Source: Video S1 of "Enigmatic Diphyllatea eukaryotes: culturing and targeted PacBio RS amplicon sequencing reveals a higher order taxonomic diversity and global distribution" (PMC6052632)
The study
The authors culture strains of these freshwater protists from Norway and Asia, examine their morphology by microscopy, and sequence ribosomal RNA genes from the cultures and from environmental DNA to study the diversity and distribution of the class.

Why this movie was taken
It is part of the light-microscope description of live cells. It shows Collodictyon triciliatum strain Å85, a clonal flagellate isolate from Lake Årungen, Norway; cultures were kept in BG11 ½ medium at 17 °C with the cyanobacterium Microcystis as food. It was filmed with a Nikon D300S camera on a Nikon Diaphot inverted microscope; the methods describe differential interference contrast (DIC). There is no stain, fluorescent marker or experimental treatment; the grey-green shading is not a label. Single panel, with no printed clock or scale bar; frame interval, playback speed and magnification are not stated. Earlier reports give Collodictyon cell lengths of 15–60 µm. About half of the frames are repeats.

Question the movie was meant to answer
What do live cells of this strain look like, and how, if at all, do they move?

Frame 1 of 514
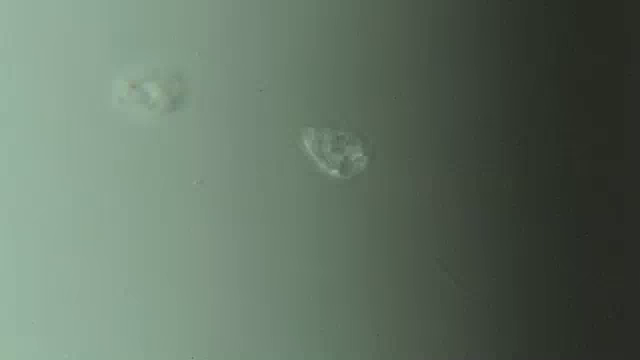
Collodictyon triciliatum is a free-living single-celled predator with no cell wall, so its shape depends on its cytoskeleton and changes easily. In earlier descriptions, four roughly equal flagella arise at the front of the cell and drive swimming, while a groove runs along the ventral side toward the rear. Pseudopodia put out from this groove engulf algae or cyanobacteria, which are then digested in food vacuoles; here the food supplied is Microcystis. The movie asks how these unstained, living cells look and whether they swim, crawl or stay put.

Two cells are present. The one nearer the focal plane is a rounded teardrop, broad at one end and tapering at the other, as expected of a flexible, polarised cell. Its broad end is probably the flagellar front, but no flagella are resolved, so its direction of travel is still open. DIC contrast, which comes from differences in refractive index, shows a sharp edge along one flank and a lumpy interior that probably contains vacuoles and food remains; the groove cannot be identified with confidence. The second cell is blurred, so it lies at another depth, which would fit cells suspended in the medium rather than all resting on one surface. A single frame cannot show whether either is moving.

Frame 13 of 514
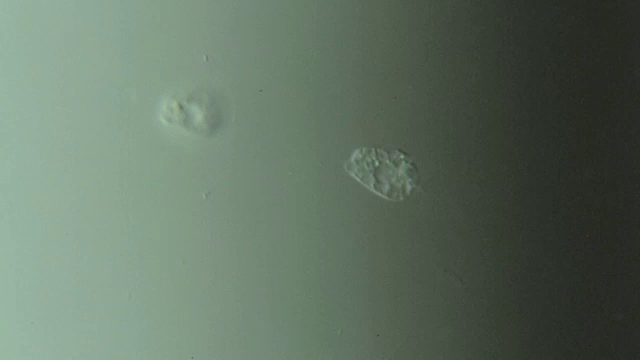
Both cells are travelling through the medium, probably by swimming. The sharper cell has advanced by most of a body length with its broad end leading and almost no change of heading, which supports the earlier guess that this end is the flagellar front. A faint thread there may be a flagellum, but no beat is resolved. The second cell has moved nearly as far in almost the same direction, so a shared current could contribute. Small particles nearby shift the same way but much less, arguing against stage movement alone; they could lie in slower fluid near the glass, so drift is not excluded.

The leading cell keeps its teardrop outline, with no obvious pseudopodia, so crawling is unlikely. Its cytoplasm is now resolved as crowded with rounded, vacuole-like compartments and refractile granules, probably including digesting prey. This clarity, and the changed pattern inside, may come from better focus and image quality or slight rolling rather than new vacuoles.

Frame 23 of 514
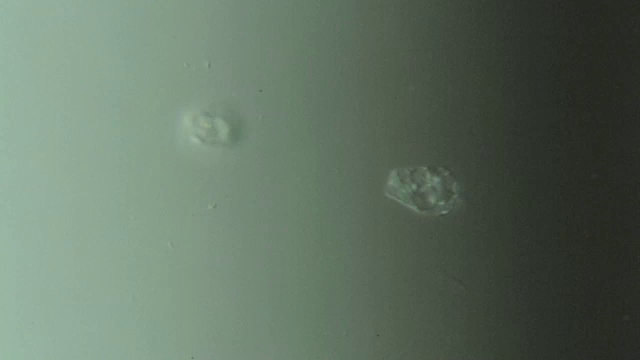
Both cells keep travelling, but they no longer match. The sharper cell covers roughly 0.6 of its length, broad end still leading, while the second covers only about half that distance, widening the gap between them. A uniform current would carry both equally, so this favours each cell propelling itself at its own pace, although flow speed could differ with depth. Free particles drift in broadly the same direction, but only about a sixth to a third as far as the leading cell, and the second cell still goes nearly twice as far as the particle beside it. Slow drift therefore adds to both tracks without explaining them. Flagella, the likely motor, remain unresolved.

The leading cell swings its long axis slightly and shows different vacuole-like compartments, while its straighter flank and blunt, angular rear stay recognisable. In the second cell, a pigmented inclusion, possibly ingested Microcystis, shifts from near the trailing end toward the middle. Rolling or tilting while swimming probably explains both changes, though focus could contribute; neither cell shows a clear pseudopodium or prey capture.

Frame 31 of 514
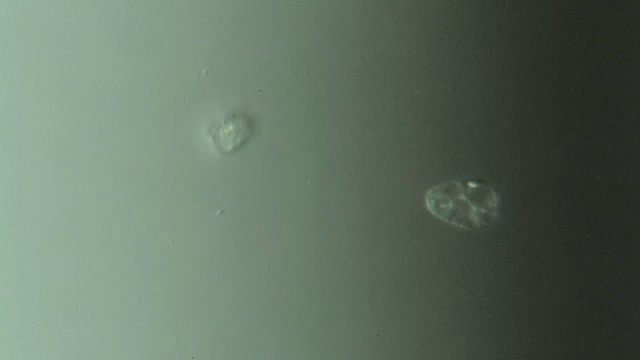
The leading cell keeps swimming broad end first, covering just over half its length, and now appears to roll about its long axis as it goes. A refractile granule moves steadily from inside the outline to one flank, while the straight flank and angular rear give way to a smooth egg shape. Focus change alone would not carry the granule sideways; cytoplasmic streaming could, but would not so readily explain the new outline, although this wall-less cell may also be flexing. In the green alga Chlamydomonas, rolling during swimming comes from a nonplanar flagellar beat (PMC7617974). Something similar could apply here, but no flagella are resolved and no full turn has been seen.

The new view shows several large, clear vacuoles separated by thin cytoplasmic strands; their contents and function cannot be identified.

The second cell advances about half as far and becomes shorter and notched at its trailing side, probably by tilting toward the viewing axis. The notch could be part of the groove, but blur leaves this open.

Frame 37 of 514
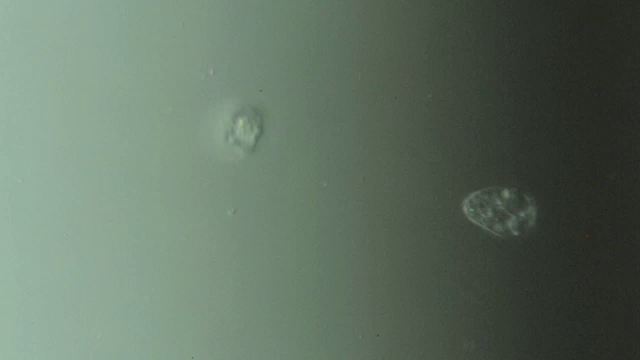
The leading cell keeps swimming broad end first and probably keeps rolling. It covers about half a length while its refractile granule moves gradually inward from the flank, changing from a rod-like to a rounder profile. A second bright granule appears at the opposite flank near the front, and the straight rear flank becomes distinct again. These shifts across the cell body fit a slow roll better than new vacuole formation, though focus change or streaming could contribute. The large clear vacuoles give way to a view of smaller compartments and granules, probably another layer of the same crowded digestive cytoplasm.

Several free particles now drift in nearly the same direction as the cells, almost as far as the second cell moves. Its advance here could therefore be mostly drift. Until now it had travelled well ahead of the particle beside it, so its own propulsion has probably faded; the leading cell still clearly outpaces the particles. The second cell also reorients, its narrow end now pointing across its path, probably by tumbling or turning in place. Neither cell shows resolved flagella or pseudopodia.

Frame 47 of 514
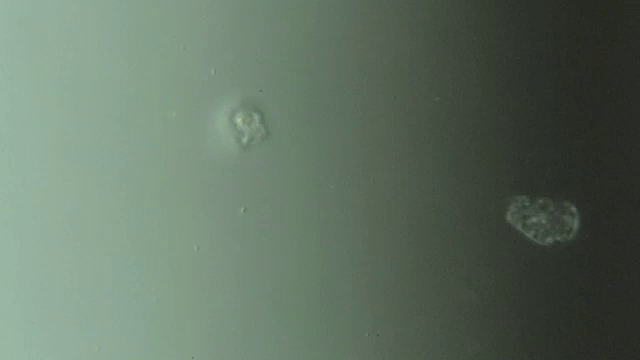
The leading cell keeps swimming broad end first, covering about 0.6 of its length at a fairly even pace, and its flank changes shape as it goes. The bright granule near one flank shifts inward and fades, then a shallow hollow appears along that same flank and deepens, while the oblique opposite flank persists. Continued rolling could explain both by bringing a depression into profile. This could be the ventral groove, the site of prey uptake in earlier descriptions, but bending of the wall-less body or a focus change could look similar. A lumpy interior remains visible, with no clear pseudopodium or prey.

The second cell barely advances, less than several free particles drift, so it shows no net propulsion here. Its notched end opens into two blunt lobes, probably as the cell turns nearly in place and presents its groove, or as it changes shape; blur prevents a choice. The leading cell still far outpaces the particles, supporting active swimming, although its flagella remain unresolved.

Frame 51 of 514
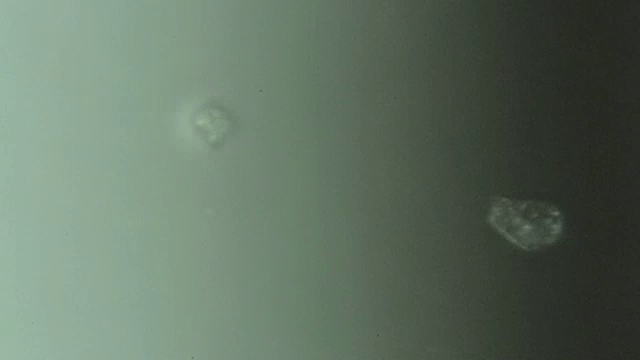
The leading cell almost certainly keeps swimming broad end first, although its apparent backward jump would suggest a reversal. It first creeps forward, then slips back by about a quarter of its length. At the same time the second cell and a free particle shift the same way, about twice as far, while specks fixed in the optics stay put. Such a shared, abrupt displacement, which smears the leading cell's granules into streaks midway, points to the stage being moved to follow it. Measured against that particle, the cell still gains roughly a fifth of its length, close to its earlier pace, with no turn-around.

The second cell moves almost exactly with the particle, so it again shows little propulsion of its own. Its two lobes merge into a rounder outline, but particles blur out together, so refocusing could explain this as well as turning. The leading cell keeps its oblique flank, shallow hollow and central bright granule, so it shows little further rolling here.

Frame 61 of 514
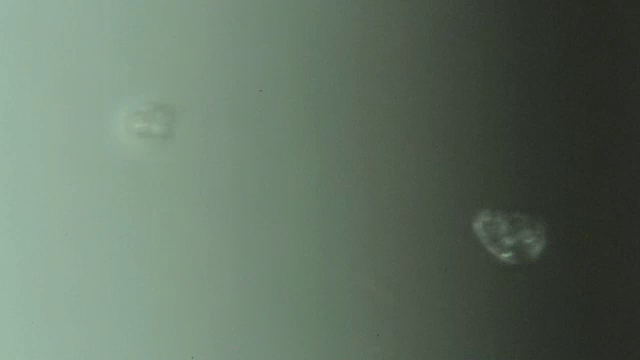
The leading cell keeps swimming broad end first and resumes rolling about its long axis. The bright granule near its centre travels steadily to the oblique flank, while small granules near the front shift the same way and a large, round, clear vacuole becomes distinct near the opposite flank. Parts at different places crossing the body together fit turning of the whole cell better than local streaming, although sharper focus also helps reveal the vacuole. The cell appears to slip back slightly, but only because the stage is shifted early and probably again at the end, where its granules smear. Against a nearby particle, it gains about a third of its length before that last shift.

The second cell regains its lobes as that particle sharpens, so its earlier rounding was mostly defocus. The lobes persist until the final smear, consistent with a groove or deformable surface. It slips slightly past the particle, away from the leading cell, but depth-dependent drift could explain this as well as weak swimming.

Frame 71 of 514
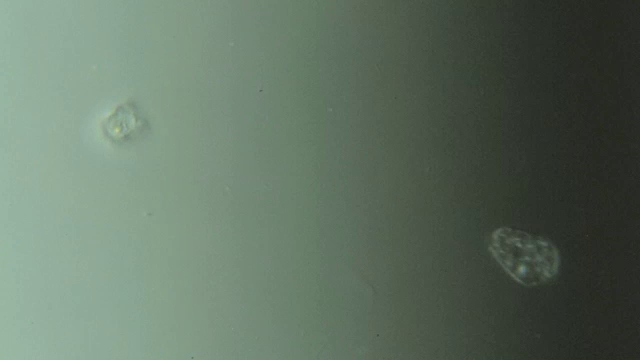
The leading cell keeps swimming broad end first and probably keeps rolling. It seems to drop back at first, but the second cell shifts the same way about twice as far, so the stage is still moving. Once that stops, the leading cell covers roughly 0.3 of its length along its long axis while the second cell stays put. Its bright granule, having reached the oblique flank, now moves inward and looks round, as expected if it has passed over the edge onto the other face. Meanwhile the hollow gives way to a smooth egg shape, and the large clear vacuole to a view of crowded small compartments. Focus change or flexing could contribute.

The second cell, now sharper, has an angular, lobed outline and a yellowish inclusion, possibly digesting food. Its lobes swing slightly without net travel, suggesting slow turning in place or shape change. They could be groove margins or short pseudopodia. No flagella are resolved in either cell.

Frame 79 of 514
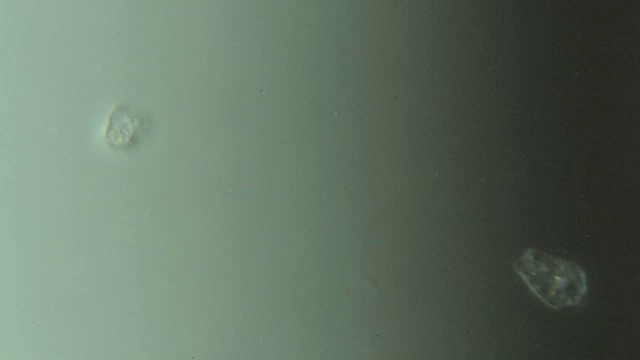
The leading cell keeps swimming broad end first, covering about 0.45 of its length in small, even steps along a nearly constant heading. The second cell and free particles hardly shift, so neither stage movement nor drift can account for this advance. Such steady progress fits continuous flagellar propulsion, though the flagella remain unresolved.

It probably also keeps rolling. Its bright granule moves further inward from the oblique flank and dims as its outline becomes less distinct, while that flank turns into a long, straight, sharp edge and the rear becomes more angular. This resembles the straight-flanked view seen earlier, as a rotating, asymmetric body would show, but does not establish a full turn; focus change or flexing could also contribute.

The second cell stays in place as its lobes draw into a more compact oval and its yellowish inclusion becomes less distinct. Slow turning or shape change could do this, but a nearby particle also fades, so defocus probably contributes. Neither cell shows prey capture.

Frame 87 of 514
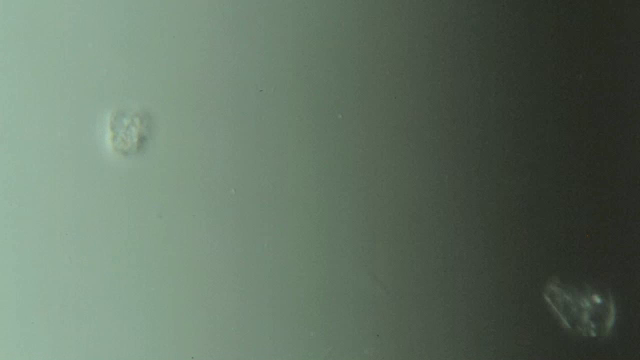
The leading cell keeps swimming broad end first, covering about half its length, and its continued rolling now looks more convincing. Its bright granule carries on across the body from the middle toward the flank opposite the long straight edge, becoming compact and brilliant near the front. Since it earlier crossed toward the straight flank and then turned back inward, this fits passage across the other face of a rotating cell, perhaps approaching a full turn, although focus and streaming could contribute.

As the granule crosses, the flank it approaches loses its smooth outline and becomes hollow between the angular rear and the granule. A hollow appeared opposite the oblique flank once before, so its return favours a lasting depression, possibly the ventral groove, over a passing bend; defocus of that edge remains possible. A large clear vacuole also shows near the front.

The second cell shifts little more than the free particles and regains a squarish, notched outline, probably by slow turning or reshaping. No flagella or prey capture are resolved.

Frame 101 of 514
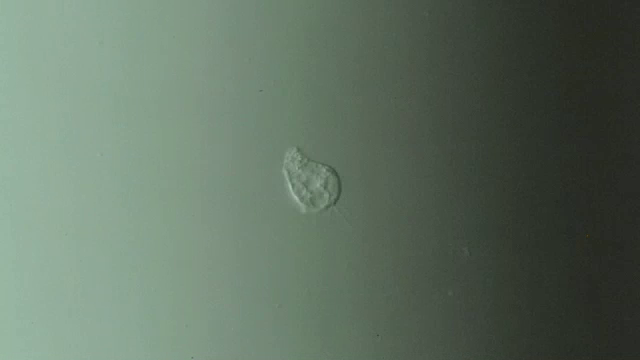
The leading cell keeps swimming broad end first, covering about half its length until it is leaving the view, as its bright granule nears the hollow flank. The record then breaks: a cell lies at the centre, nearly stationary, with the second cell and the surrounding free particles all replaced at once and no smear between. This is a cut to another place or moment, not a burst of speed or a sudden stop. The new cell's straight flank, opposite hollow and narrow rear match the leading cell, so it may be the same individual, but all cells of this strain could share that shape and identity is unknown.

This view gives the first direct evidence of the motor: at least one fine thread, almost certainly a flagellum, extends from the broad end. This strongly supports that end as the flagellar front, although neither all four flagella nor a beat can be made out. Clearer contrast shows large vacuole-like compartments filling the broad front and finer granules in the knobbly rear. The hollow fits the groove, but does not prove it.

Just before the break, the second cell sharpens into a rounded, compartment-filled body and moves little more than nearby particles, so again it shows no clear propulsion.

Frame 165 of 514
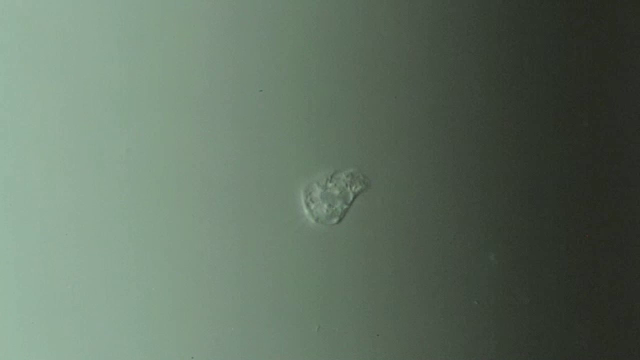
The cell in this view is reorienting rather than cruising: its front–rear axis swings through about a quarter turn, slowly at first and then faster, while it makes little net headway against nearby free particles. Drift or small stage movements add shared displacement, but cannot explain this rotation. Pivoting like this probably comes from uneven force among the flagella and would let a swimmer choose a new heading; nothing visible shows what triggered it.

Two long, fine flagella can now be separated, arising close together at the broad end and swinging round with the body. This confirms the flagellar front, although the expected four are not resolved and individual beats cannot be followed. Their final fading is probably defocus.

The initially straight flank becomes angular, then rounded, while the opposite flank still hollows near the rear. Rolling and flexing of the wall-less body could both contribute. A pigmented inclusion emerges in the narrow rear, possibly digested Microcystis, among persistently crowded vacuole-like compartments. No prey capture or clear pseudopodium is seen.

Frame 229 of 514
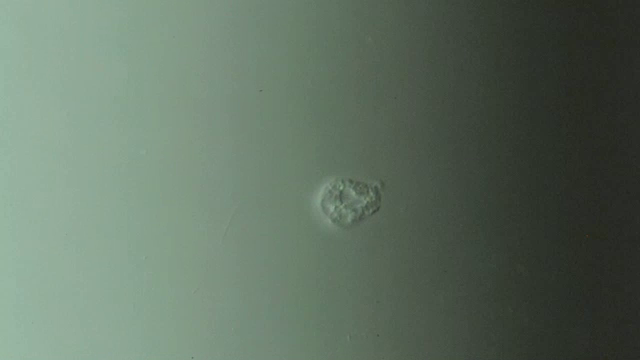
The cell finishes its turn, then holds its new heading without resuming cruising. Its front–rear axis swings further early on and then steadies. Later it slips slightly rear-first, but at least one nearby free particle appears to drift the same way at least as far, so passive drift explains this better than reversed swimming.

As it turns, the body shortens and the narrow, curved rear draws into a blunt, rounded outline. Tilting toward the viewing axis probably contributes, since the front edge also blurs; contraction of this wall-less cell could add to it. The rear flank hollow leaves the profile, while a large clear area becomes distinct at the centre, ringed by granular cytoplasm. It could be a vacuole or the groove seen face-on.

A small knob emerges at the rear late on, perhaps a short pseudopodium or simply the tail tip tilting back into view. A fine thread appears well ahead of the front, but no connection to the cell is visible, so it may be a flagellum's far end or a loose filament.

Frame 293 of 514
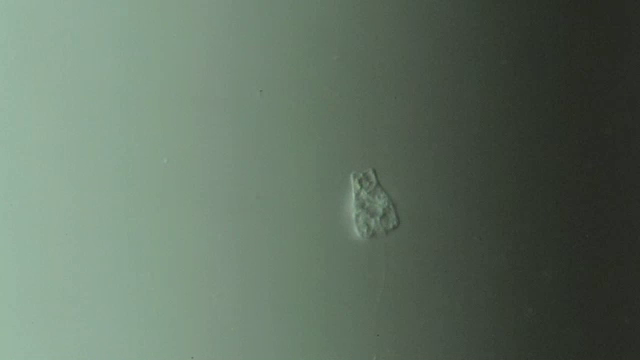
The cell starts reorienting again, so the steady heading described last time was a pause rather than the end of its turning. It holds still at first, then swings its front–rear axis through roughly a quarter turn while barely changing place, and slows toward the end. Uneven flagellar force could again drive this pivot. A faint thread now trails away from the broad end, probably a flagellum, which suggests that this end is still the front; no beat is resolved. The cell's small net shift is similar to that of a faint free particle, so drift could account for it.

As it swings, the cell changes from rounded to a longer, sharp-edged wedge. The blurred front comes into focus at the same time, supporting tilt as a main cause of the earlier shortening, though the wall-less body may also be stretching. The former rear knob becomes part of a squared-off tail with two short corners, possibly posterior lobes, and the front shows a notch, perhaps the groove's margin. The central clear area gives way to several vacuole-like compartments.

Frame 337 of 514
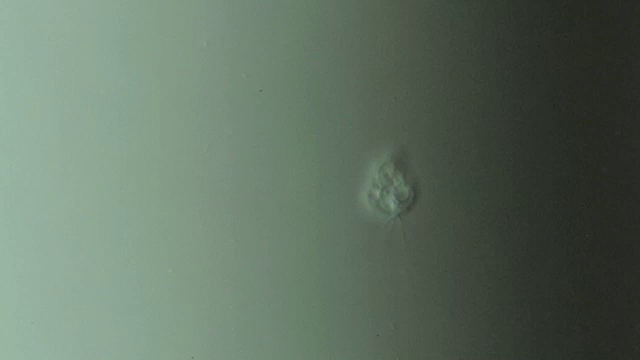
The cell stops pivoting sideways and probably tips its rear out of the focal plane instead. The squared-off tail blurs first and the body gradually shortens to a compact oval, while the front and flagellar bases stay visible. Refocusing alone would not readily shorten the body this much, though focus change or contraction of this wall-less cell could contribute.

The broad end is now confirmed as still the front: its single long thread is joined by a second at a different angle, and finally at least three fine flagella fan out from almost one point. They change angle relative to the body, so they are probably active, but a beat cannot be followed and the expected four cannot be counted with certainty.

The cell does not resume cruising. It first shifts slightly sideways, no faster than the free particles, then retreats steadily rear-first by about 0.3 of its length. The particles meanwhile drift sideways and slightly the opposite way, so drift cannot explain the retreat. The flagella may be pushing the cell backward as they fan out, although tipping could exaggerate the shift. The front notch gives way to a rounded edge, leaving the groove unconfirmed, and vacuole-like compartments still crowd the cytoplasm.

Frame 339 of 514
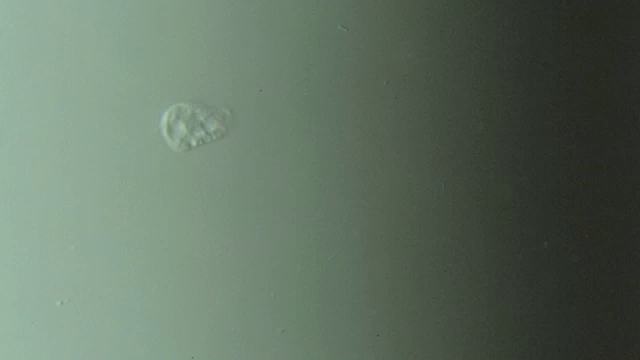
The record breaks here, so the cell's sudden new place and heading are not a burst of swimming or a fast turn. Just before the break it barely moves and still holds its flagella fanned from the front. Then its position, outline and the surrounding free particles all change at once, while specks fixed in the optics stay put. This is a cut to another moment or place, and whether this is the same individual is unknown.

The cell now lies side-on and in better focus, as an asymmetric wedge with one rounded broad end, one straight flank and a narrower opposite end. The broad end is probably the flagellar front, as before, but no flagella are resolved to confirm it. Large, clear vacuole-like compartments lie at the broad end and further back, with small granules along the straight flank, again probably digestive cytoplasm. A faint projection at the narrow end could be a posterior lobe or short pseudopodium. Motion cannot be judged from this single new view.

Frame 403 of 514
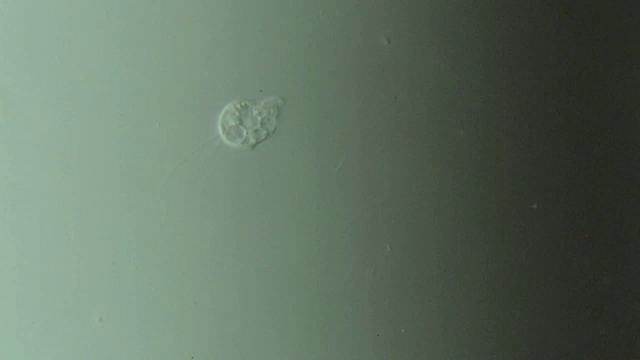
The cell hovers rather than cruises, and the flagella now confirm that its broad end is the front. Fine threads emerge there and sharpen until at least one reaches roughly one and a half body lengths from the front. It is held in a gentle arc that changes little through much of this stretch, with no whole-length beat visible, so weak flagellar activity could explain the hovering; a second thread at another angle shows late on. The cell shifts tail-first, yet free particles drift largely the same way, leaving only about a third of a body length unexplained. Depth-dependent flow could account for that as well as weak backward propulsion.

Early on, the cell swings its axis slightly and its straight flank rounds out, probably by rolling or tilting; it then holds its heading. The flank beside the tail becomes notched, perhaps at the groove's margin, and the tail ends in a hooked lobe that could be a short pseudopodium. Several round vacuoles persist as focus improves, separated by thin cytoplasm, so this looks like a stable, foamy cell interior. None visibly collapses, so there is no sign of a contractile vacuole emptying, and no prey is captured.

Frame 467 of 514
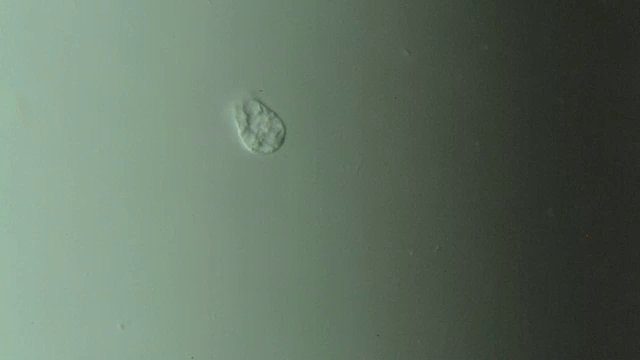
The cell pivots again without cruising. Its flagellar front swings through roughly a quarter turn, fastest early on, then more slowly. Uneven flagellar force probably drives this, as before: one long thread leads the turning front, then at least two flagella fan from nearly one point at changed angles, before fading as focus shifts. The cell barely changes place and lags slightly behind the drifting free particles, so it makes no forward headway.

As it turns, the tail briefly blurs, then the body draws out into a pear shape and the hooked lobe resolves into a squared tail with two short corners. A similar tail appeared before the cut, which favours recurring posterior lobes or groove margins over the brief pseudopodium suggested last time, though it does not prove this is the same individual. The tail then blurs again and the body shortens to an oval, probably by tipping out of focus, perhaps with contraction. Large vacuole-like compartments still fill the cytoplasm; their changing pattern fits rolling, and no feeding is seen.

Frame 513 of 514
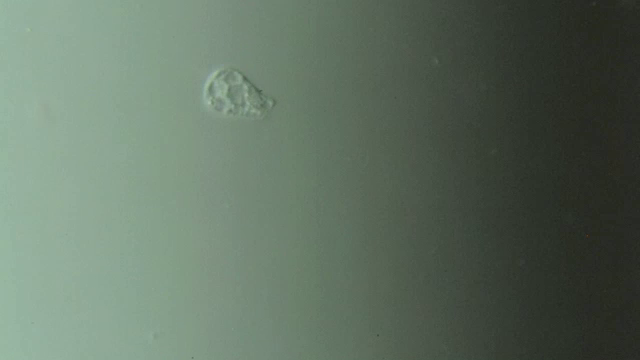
The cell turns over and starts swimming again. At first it drifts with the free particles while its body shortens to a nearly circular outline. It then lengthens with its broad end facing where the blurred, narrow end had been and the tail on the opposite side. This probably means it tipped through an end-on view and nearly reversed its heading, which supports tilting over contraction as the main cause of the earlier shortening. A side notch, possibly the groove's margin, appears midway and then leaves the profile.

Once turned, the cell advances broad end first against the drift, gaining most of a body length relative to the particles. Flow alone cannot explain this, so flagellar propulsion is likely, although no flagella are resolved. The two-cornered tail reappears and then narrows to a small knob, probably through rolling or flexing. Large, clear vacuole-like compartments fill the front, with finer granules toward the tail. The movie thus shows swimming alternating with pivoting or hovering, but no clear crawling or prey capture.

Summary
Collodictyon is a wall-less, single-celled predator that swims with flagella at its broad front; its cytoplasm is crowded with vacuole-like compartments, probably including digesting prey. In frames 1–100 the leading cell swims broad end first, travelling about four times as far as free particles drift in the first half. A second cell also outruns the particles at first, but from about frame 37 it mostly drifts and turns in place. The leading cell's asymmetric outline and a bright granule shift across the body, as expected if it rolls about its long axis.

A definite cut follows frame 100, so whether the next cell is the same individual is unknown. It pivots, with two flagella visible at its front, pauses around frame 229, pivots again by frame 293, then shows at least three flagella and backs away slightly by frame 337. After a second cut, at frame 339, a cell that may be another individual hovers with a long flagellum held in an arc (to frame 403), pivots (to 467), then turns over and swims against the drift (to 513). Uneven flagellar force probably drives the turns. Neither feeding nor crawling is seen.

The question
The movie answers partly. Live cells are colourless apart from small pigmented inclusions, wedge- to pear-shaped, broad in front and narrow behind, and packed with large clear vacuole-like compartments and granules (frames 101, 293, 513). Tails can look squared, two-cornered or knobbed. They do move: directed swimming is clear in frames 1–100, because the leading cell outpaces particles, and likely near the end (about 490–513). Pivoting or hovering fills most of 101–467. Flagella are visible through much of 101–165, 293–338, 353–405 and 425–461, but all four are never counted with certainty and no beat is resolved. The groove is suspected, not confirmed. No crawling is seen here, but the paper's other movie is described as showing a cell of this strain clinging to the dish by a veil and pseudopodia, so swimming is not its only behaviour. Without scale or timing, size and speed cannot be given.

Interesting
First, cells either swim straight or pivot nearly in place. Because cuts separate the first swimming from the later pivoting, only the last stretch shows one cell change between them, from pivoting to swimming. This could be a search behaviour that reorients the cell, or a response to light or confinement. Long, uncut tracking at low light, with and without Microcystis, would test it.

Second, the swimming cell probably rolls: its granule crosses the body while a flank hollow disappears and returns (frames 47–87). If the granule at the same flank at frames 31 and about 87 is one and the same, a turn takes roughly 55–60 frames. A nonplanar beat or a lasting groove could produce this and steady the path. I am moderately confident; focus change and flexing remain alternatives. High-speed imaging at several focal depths, with beads marking the surface, could separate them.

Third, a two-cornered tail appears around frames 285–301 and again after the second cut (about 437–457 and 503–509). It could be a recurring posterior structure, perhaps groove margins, rather than brief pseudopodia. Confidence is low, since tilt alters the outline. Scanning electron microscopy and live membrane or actin labelling, during swimming and feeding, would help.

